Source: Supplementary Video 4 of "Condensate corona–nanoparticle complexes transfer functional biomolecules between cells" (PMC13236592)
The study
The authors feed magnetic-cored, silica-shelled nanoparticles to producer cells and use magnets to collect the particles that the cells release again. These carry an added coat of cell-derived material and are called particle complexes. The authors then give them to fresh cells and follow coat and core separately.

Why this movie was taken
It is one of the live-cell recordings of particle complexes inside recipient cells, here with the endoplasmic reticulum (ER) marked. The complexes came from A549 cells and were given to A549 cells at 40 µg/ml. Red, coat proteins labelled with the dye AF405; green, particle core (Cy5 in the silica); blue, EGFP-calnexin, an ER marker. The colours are false colours. Single panel. The printed clock runs from 0 to 5 min 44.5 s; the file has about 17 distinct images, so roughly 20 s apart on average. The time since particles were added is not stated. Scale bar 2 µm.

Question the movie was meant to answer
Where are the coat and the core relative to each other and to the ER, and does any of this, including the shape of the ER, change over time?

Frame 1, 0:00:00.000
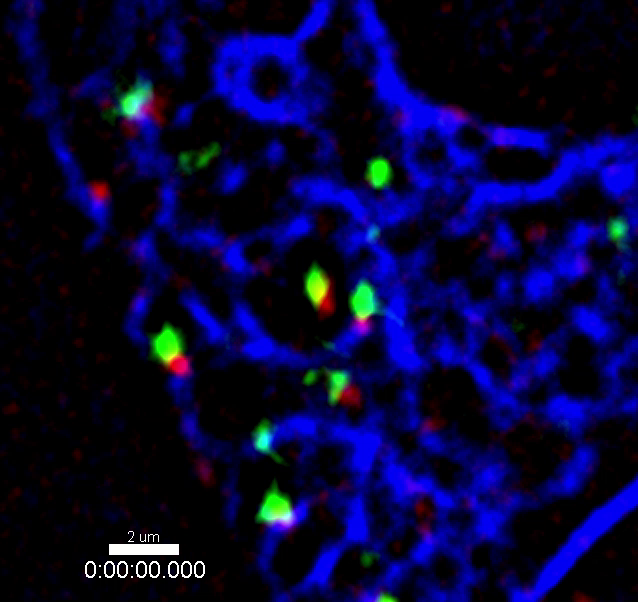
The recipient A549 cell's ER is one continuous membrane system of tubules and flattened cisternae, marked here by the chaperone calnexin. The ER normally remodels by growing, sliding and fusing tubules, and in other cells its contacts with endosomes help cargo sorting and endosome maturation (PMC10243584). Particle complexes usually enter by endocytosis, so these probably sit in endosomes or lysosomes, although no marker here shows that membrane. The experiment asks whether coat and core stay together after uptake, and whether either associates with the ER or alters its shape.

At this moment the ER forms an open meshwork with round gaps, a conspicuous ring and a denser interior; the thick, smooth band at one edge may be nuclear envelope, and it carries no coat signal. Most bright cores lie against ER strands or within gaps, including one pair inside a large ER-bordered space, as expected for cargo in vesicles. Six of about nine bright cores carry coat on one side, overlapping only partly. That could mean coat is peeling away, but the offset points in much the same direction in most pairs, so channel misregistration or motion between exposures could produce it. More telling are three cores with almost no coat and a coat spot on an ER strand without a core, which suggest that some have already separated or never carried both labels.

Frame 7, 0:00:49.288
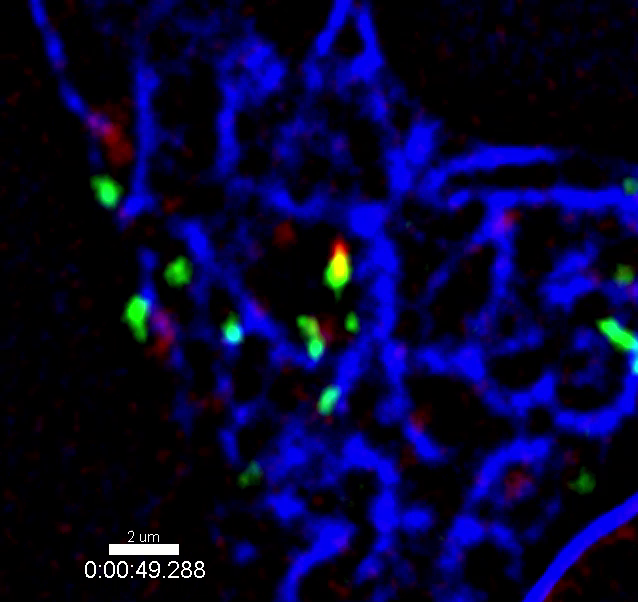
The ER is remodelling quickly, on a timescale of tens of seconds. The conspicuous ring is still present partway through but gone by the end. Around the large space, a smooth ER arc appears along one side and then breaks up, while straighter tubules and wider gaps form elsewhere. Tubule sliding, fusion and retraction probably drive this, although structures leaving the focal plane would look similar. The smooth, presumed nuclear-envelope band shifts only slightly, so drift of the whole cell is not enough to explain it. Nothing here ties the remodelling to the complexes.

One core with coat remains in the large space, probably the same complex, but its coat now lies on the opposite side. A fixed channel offset cannot explain that reversal; rotation, rearrangement or motion between exposures could. Several other cores have little or no coat, and coat patches lie apart from cores, supporting a mixed population. The sampling is too sparse to show any one complex separating.

A faint coat-channel fringe now runs along the far side of the presumed nuclear envelope, where there was none at the start although calnexin there was already just as bright. It is too faint and new to interpret yet.

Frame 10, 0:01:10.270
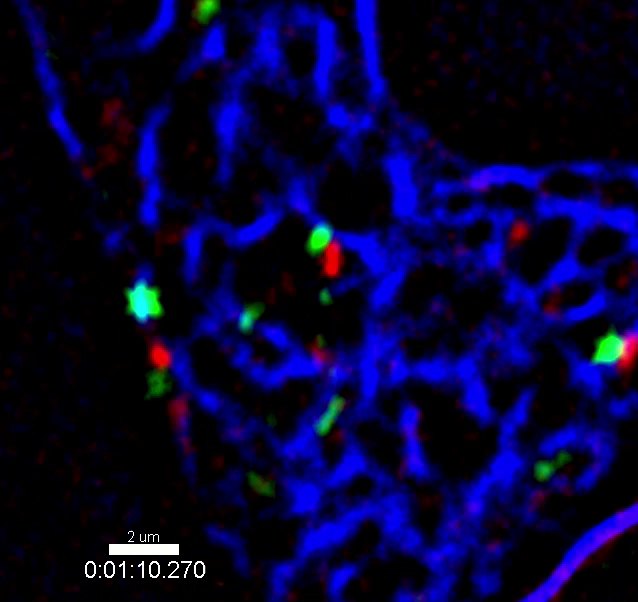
Coat-channel signal now coats the whole visible length of the presumed nuclear envelope, the clearest new event in this interval. It was a faint fringe about 21 seconds earlier and absent at the start, while calnexin there looked the same throughout. Simple EGFP bleed-through should have been present from the start, and equally bright ER elsewhere stays almost free of coat signal. Coat material could be gathering there, a coat-rich or autofluorescent structure could be entering focus, or EGFP there could have exceeded what the display shows; no marker separates these.

The ER has also re-knit. Where it ran as long, near-parallel tubules around wide gaps, it now forms a ladder of smaller closed loops. New tubules bridging and fusing at three-way junctions would do this, although a focus change could add to it. The presumed nuclear envelope hardly moves. Loops form with and without particles, so this looks like ordinary ER dynamics.

In the large space, what is probably the same complex now has its core against an ER strand and its coat beside it, touching but barely overlapping. They may be parting, or sitting apart within one endosome; motion between exposures remains possible. Coat lies on different sides of other cores, again arguing against a fixed offset. A core overlapping ER signal lacks obvious coat, and coat spots without cores sit beside ER tubules, consistent with earlier separation.

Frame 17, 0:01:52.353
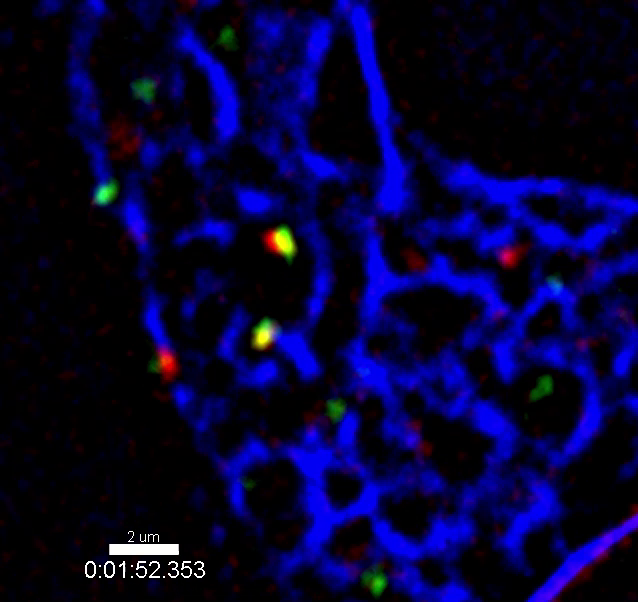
Coat and core in the large ER-bordered space have not drifted further apart. After barely touching, they overlap partly within about 21 seconds, then almost wholly, with the remaining coat on the opposite side. If this is one complex, the two are probably still tethered or share a vesicle that tumbles, although motion between exposures could contribute. This weakens my earlier suggestion that they were parting. A nearby core that seemed bare now overlaps coat, so apparent lack of coat in one frame is poor proof of shedding. Stronger evidence is a coat spot that stays near the same ER junctions throughout, without a visible core in this plane.

At the cell margin, a core with bright coat at one end appears stretched along an ER tubule. About 21 seconds later a core lies 2.7 µm farther along, now almost without coat. If it is the same one, this fits transport on microtubules and perhaps loss of its coat, but it may be a different carrier. The ER meanwhile replaces the ladder with irregular polygons, in areas with and without complexes, as in ordinary remodelling. Coat-channel signal persists along the presumed nuclear envelope.

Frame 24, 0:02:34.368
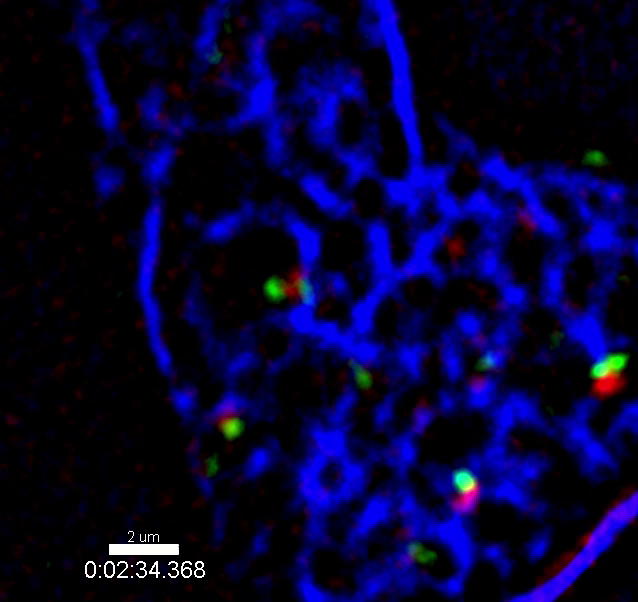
Coat and core overlap less here, the strongest hint of separation so far, though not proof. Two complexes in the large ER-bordered space go from broad overlap to coat spots with cores beside them and a nearly bare core. In one probable pair, near-complete overlap gives way within about 21 seconds to a gap of about 1.1 µm, centre to centre. By the end, one coat patch sits between two cores, one of them against the ER. They could be parting inside an endosome, or several carriers may be meeting, since identities are uncertain over 20-second gaps. Motion between exposures matters: the coat-channel line along the presumed nuclear envelope shifts from its far side to its cytoplasmic side. Yet coat lies on different sides of different cores, so uniform drift cannot explain everything.

Some cores coincide with calnexin signal, which could be ER contact, membrane above or below, or bleed-through; it does not show entry into the ER. The ER briefly forms a long U-shaped fold, then returns to small polygons, while one straight strand persists. This still looks like ordinary remodelling rather than damage.

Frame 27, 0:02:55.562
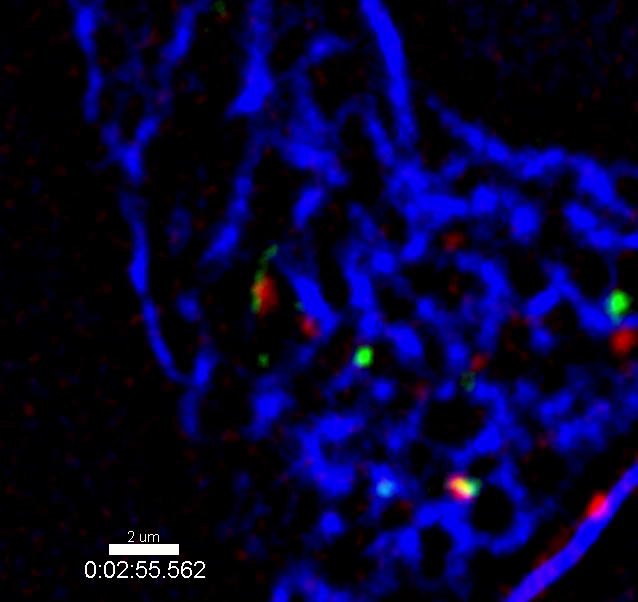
One complex now shows its core and coat fully apart, a gap as wide as the one about 40 seconds earlier, and perhaps as transient. Beside an ER strand near the cell interior, what is probably the same pair has moved nearly 2 µm, and its touching signals now lie about 1 µm apart, centre to centre. The coat could have left the core, perhaps in its own carrier. However, the core leads along the direction of travel, so rapid transport between exposures could also stretch the gap. Another complex does the reverse, with coat and core overlapping more, so there is no uniform trend toward separation.

A bright coat patch without a visible core now abuts the presumed nuclear envelope, on top of the fainter coat-channel line there. It may have been transported there or entered focus; contact does not show delivery into that membrane. The earlier coat-only spot among ER junctions is no longer distinct, while a second, dimmer one nearby holds its place.

The ER swaps its curved border around the large space for longer, converging strands, and a Y-shaped junction appears at the margin. It remains a connected network rather than fragmenting.

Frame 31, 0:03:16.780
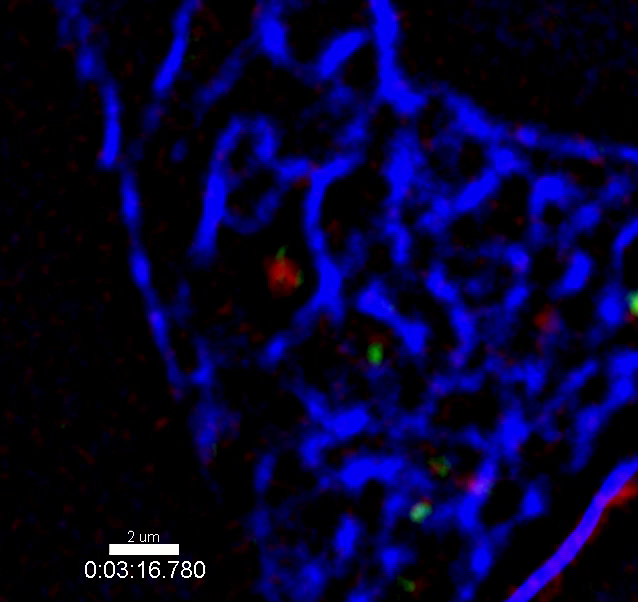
Coat and core are still exchanging positions without a steady trend toward separation, but far fewer of either are in view. The area of core signal in this plane is now about a twentieth of that at the start, while the ER in view has shrunk by only about an eighth, so departure of the cell cannot explain it. Carriers leaving the focal plane, or bleaching, could.

In the large ER-bordered space, the core signal that ran along the coat shrinks to faint fragments at the edge of a rounder coat patch. A carrier leaving focus or tumbling would explain this better than core breakdown, since silica should not dissolve in 21 seconds. The complex that overlapped most is gone, leaving a dimmer coat patch and a core about 1 µm apart nearby, though their identities are uncertain. The pair that looked fully apart cannot be followed: its core reaches the field edge and its coat is not visible where it was.

The coat patch at the presumed nuclear envelope now lies on the opposite side, and the coat-channel line there shifts the same way, so motion between exposures probably contributes; crossing that membrane is not shown.

The ER extends a smooth strand along the large space and forms a hooked loop beside it, while the marginal Y-junction disappears. The network still remodels without fragmenting.

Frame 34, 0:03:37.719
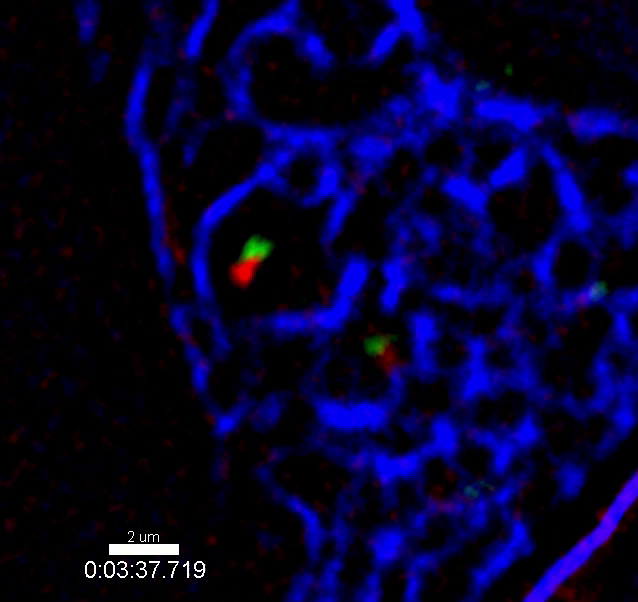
Coat and core are still travelling as pairs. In the large ER-bordered space, the core that had faded to fragments is bright and compact again, abutting its coat end to end. If this is the same complex, the fading was a focus change or tumbling, not loss of core. Just below it, a core that looked bare now has a dim coat patch beside it, again warning against reading single-frame bareness as shedding. The two pairs are offset in different directions, so no single channel shift explains both.

No coat-only spot now stands out among the ER junctions, probably through movement or defocus, so I would give those spots less weight as evidence of separation. The coat patch at the presumed nuclear envelope is also no longer distinct, but the fainter coat-channel line there persists, now centred close to the calnexin.

The ER rebuilds a curved border around the large space and forms a broad loop above it. The network, its margin and the presumed nuclear envelope all shift the same way, the network by about 0.6 µm, so drift accounts for some of this, but the changed connections indicate remodelling.

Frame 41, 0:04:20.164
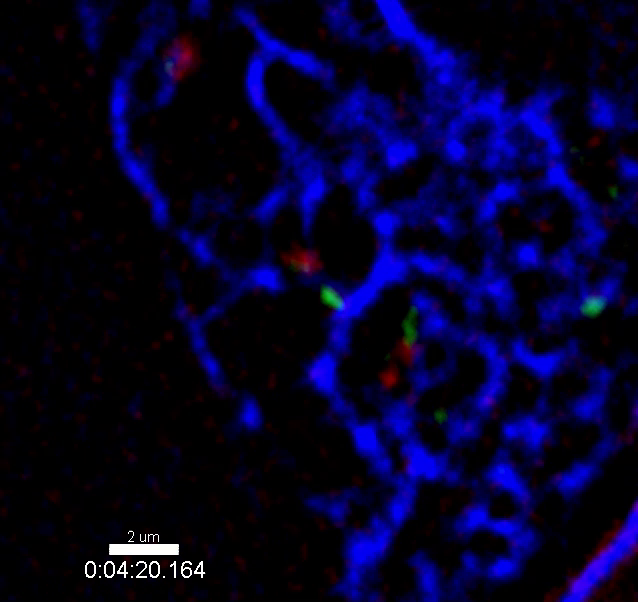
Coat and a bright core in the large ER-bordered space appear apart in two successive images, although their partnership is uncertain. The end-to-end pair is replaced by a compact coat spot with only a faint core streak and, about 2 µm away, a bright core with little or no coat. By the end, coat and bright core are about 1.3 µm apart, with the core against an ER branch, so the gap has narrowed. The core may have left its coat, or a second carrier may have arrived while the coat's own core moved out of focus. Midway the coat partly coincides with calnexin signal, but the overlap is gone afterwards, so brief ER contact is likelier than insertion.

Below, coat patches stay close to cores that divide into two spots and then form a streak, suggesting clustered, moving carriers.

At the presumed nuclear envelope, the coat-channel line broadens into a haze extending to both sides of the calnexin, which calnexin bleed-through alone would not produce; a tilted or refocused structure might.

The ER replaces its curved border with a long strand, then a branched junction. The presumed nuclear envelope shifts about 0.7 µm while part of the margin moves the other way, so the cell is deforming or changing focus as well as remodelling its ER.

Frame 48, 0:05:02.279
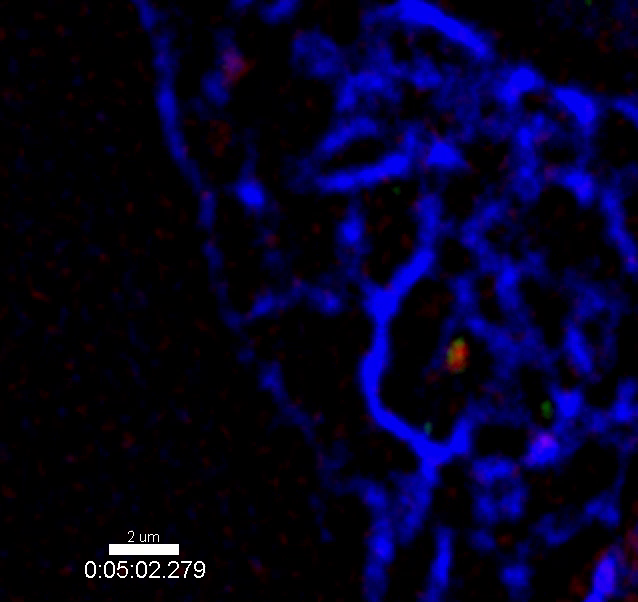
Coat and core draw back together in the one complex that can still be followed. Inside the large ER-bordered space, the lower core streak with coat at its end becomes a compact core touching its coat about 21 seconds later, then a single spot where the two almost wholly overlap. If this is one carrier, its parts probably share a vesicle that tumbles or compacts, though motion between exposures remains possible. The separated coat and bright core above are no longer visible, so their parting cannot be confirmed.

Elsewhere, a coat patch overlaps calnexin with a dim core about 1 µm away, and a coat patch near the margin lacks an obvious core; both suggest a mixed population without proving ER entry.

The ER margin shifts inward by about 1.5 µm, the network as a whole by nearly 1 µm, and the presumed nuclear envelope moves the same way, still accompanied by coat-channel haze. Cell movement or drift therefore probably carries the complex too. Even so, the ER forms a smooth curved border and a slit-like loop, remodelling without fragmenting.

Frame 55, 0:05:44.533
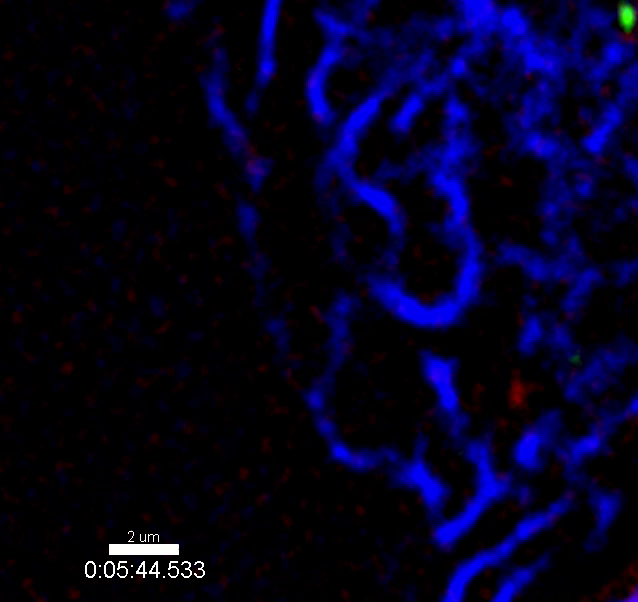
Coat and core in the large ER-bordered space spread apart again, so their near-complete overlap was not lasting compaction. About 21 seconds later, what is probably the same complex has an elongated coat patch with faint core within it and a dim core just below; by the end, a weaker coat patch remains without a visible core. The core may have separated, or the carrier may have tumbled or left focus. A core entering at the field edge does the opposite, becoming brighter while its adjoining coat dims. Its full brightness suggests that uniform bleaching does not explain why so few cores remain in view.

The ER margin shifts inward by more than 1 µm and the coat moves the same way, carrying the presumed nuclear envelope almost out of the field, with some coat-channel signal still at its corner; drift and refocusing contribute strongly. Still, the ER replaces forked tubules with a broad U-shaped fold, without fragmenting. Over the whole movie, coat and core form a mixed, shifting population near the ER that thins out in this plane, and coat-channel signal appears along the presumed nuclear envelope; neither progressive shedding nor particle-driven ER change is established.

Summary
The recipient A549 cell appears to handle particle complexes as small moving carriers within a constantly rebuilding ER. These are probably endosomes or lysosomes, but no marker shows their membrane. At 0:00, about nine bright cores lie against ER strands or in its gaps; six have coat at one side, three have almost none, and one coat spot lacks a core. Coat and core then trade positions: they overlap at 1:52, lie about 1 µm apart in probable pairs at 2:13 and 2:55, sit near each other at 4:20, almost coincide around 5:02, then spread again.

Two slower changes run beneath this. Core signal in the plane falls about twentyfold by 3:17, while the ER in view shrinks by only about an eighth; focus change or carrier movement is likelier than uniform bleaching, since a fully bright core appears at 5:44. Coat-channel signal also appears along the presumed nuclear envelope, absent at 0:00 and 0:28, a faint fringe at 0:49, clear from 1:10 and broadening to a haze by 3:59.

The ER changes within each 20-second interval, from ring and meshwork to polygons, converging strands, branched junctions and a broad U-shaped fold at 5:44, probably by tubule sliding, fusion and retraction. Late on, the ER margin moves well inward and the presumed nuclear envelope shifts the same way, almost out of the field.

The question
Partly. Coat and core lie near or against ER strands, and occur together, partly offset or alone (0:00, 1:52, 2:55). Neither sits on the ER consistently more than random placement in the cell would give, and the reticular ER gains no visible coat signal. Their relationship changes without a steady trend: the gaps at 2:13 and 2:55 could not be followed, and the one at 4:20 did not persist as a traceable pair. Separation before or during the movie is plausible, not demonstrated, given 20-second gaps, one plane and probable motion between exposures. The signal along the presumed nuclear envelope is the one hint of coat reaching ER-continuous membrane, but its source is unproven. Occasional overlap with calnexin does not show entry into the ER. ER shape changes throughout without fragmenting, in areas with and without complexes. Without an untreated cell, a particle effect can be neither established nor excluded.

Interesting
1. *Coat often sits at one side of the core.* It could be a loosened cap on a tumbling particle, or material sorted within one endosome. Confidence is low to moderate: at 0:00 most offsets share a direction, but from 0:49 they differ. Simultaneous two-channel imaging with a LAMP1 or Rab7 marker, and correlative electron microscopy, would test it.

2. *Coat-channel signal appears along the presumed nuclear envelope and changes sides (0:49, 1:10, 2:34, 3:17).* It is several times brighter than on other ER and appears without a visible change in calnexin, so simple EGFP bleed-through fits poorly, though bright calnexin is clipped in the display. Coat gathering there, or a coat-rich or autofluorescent structure entering focus, remain open. The side changes probably reflect motion between exposures. Confidence is moderate that the signal is new, low about its source. Cells with EGFP-calnexin but no particles, particles in unlabelled cells, a lamin marker and image stacks would distinguish them.

3. *The peripheral ER withdraws by several micrometres by 5:44, farther than the presumed nuclear envelope seems to move.* This could be margin retraction or normal motility, perhaps stress from light or particles; drift of about 3 µm and refocusing contribute. Confidence is low. Volumetric imaging with a plasma-membrane marker, in treated and untreated cells at different light doses, would test it.

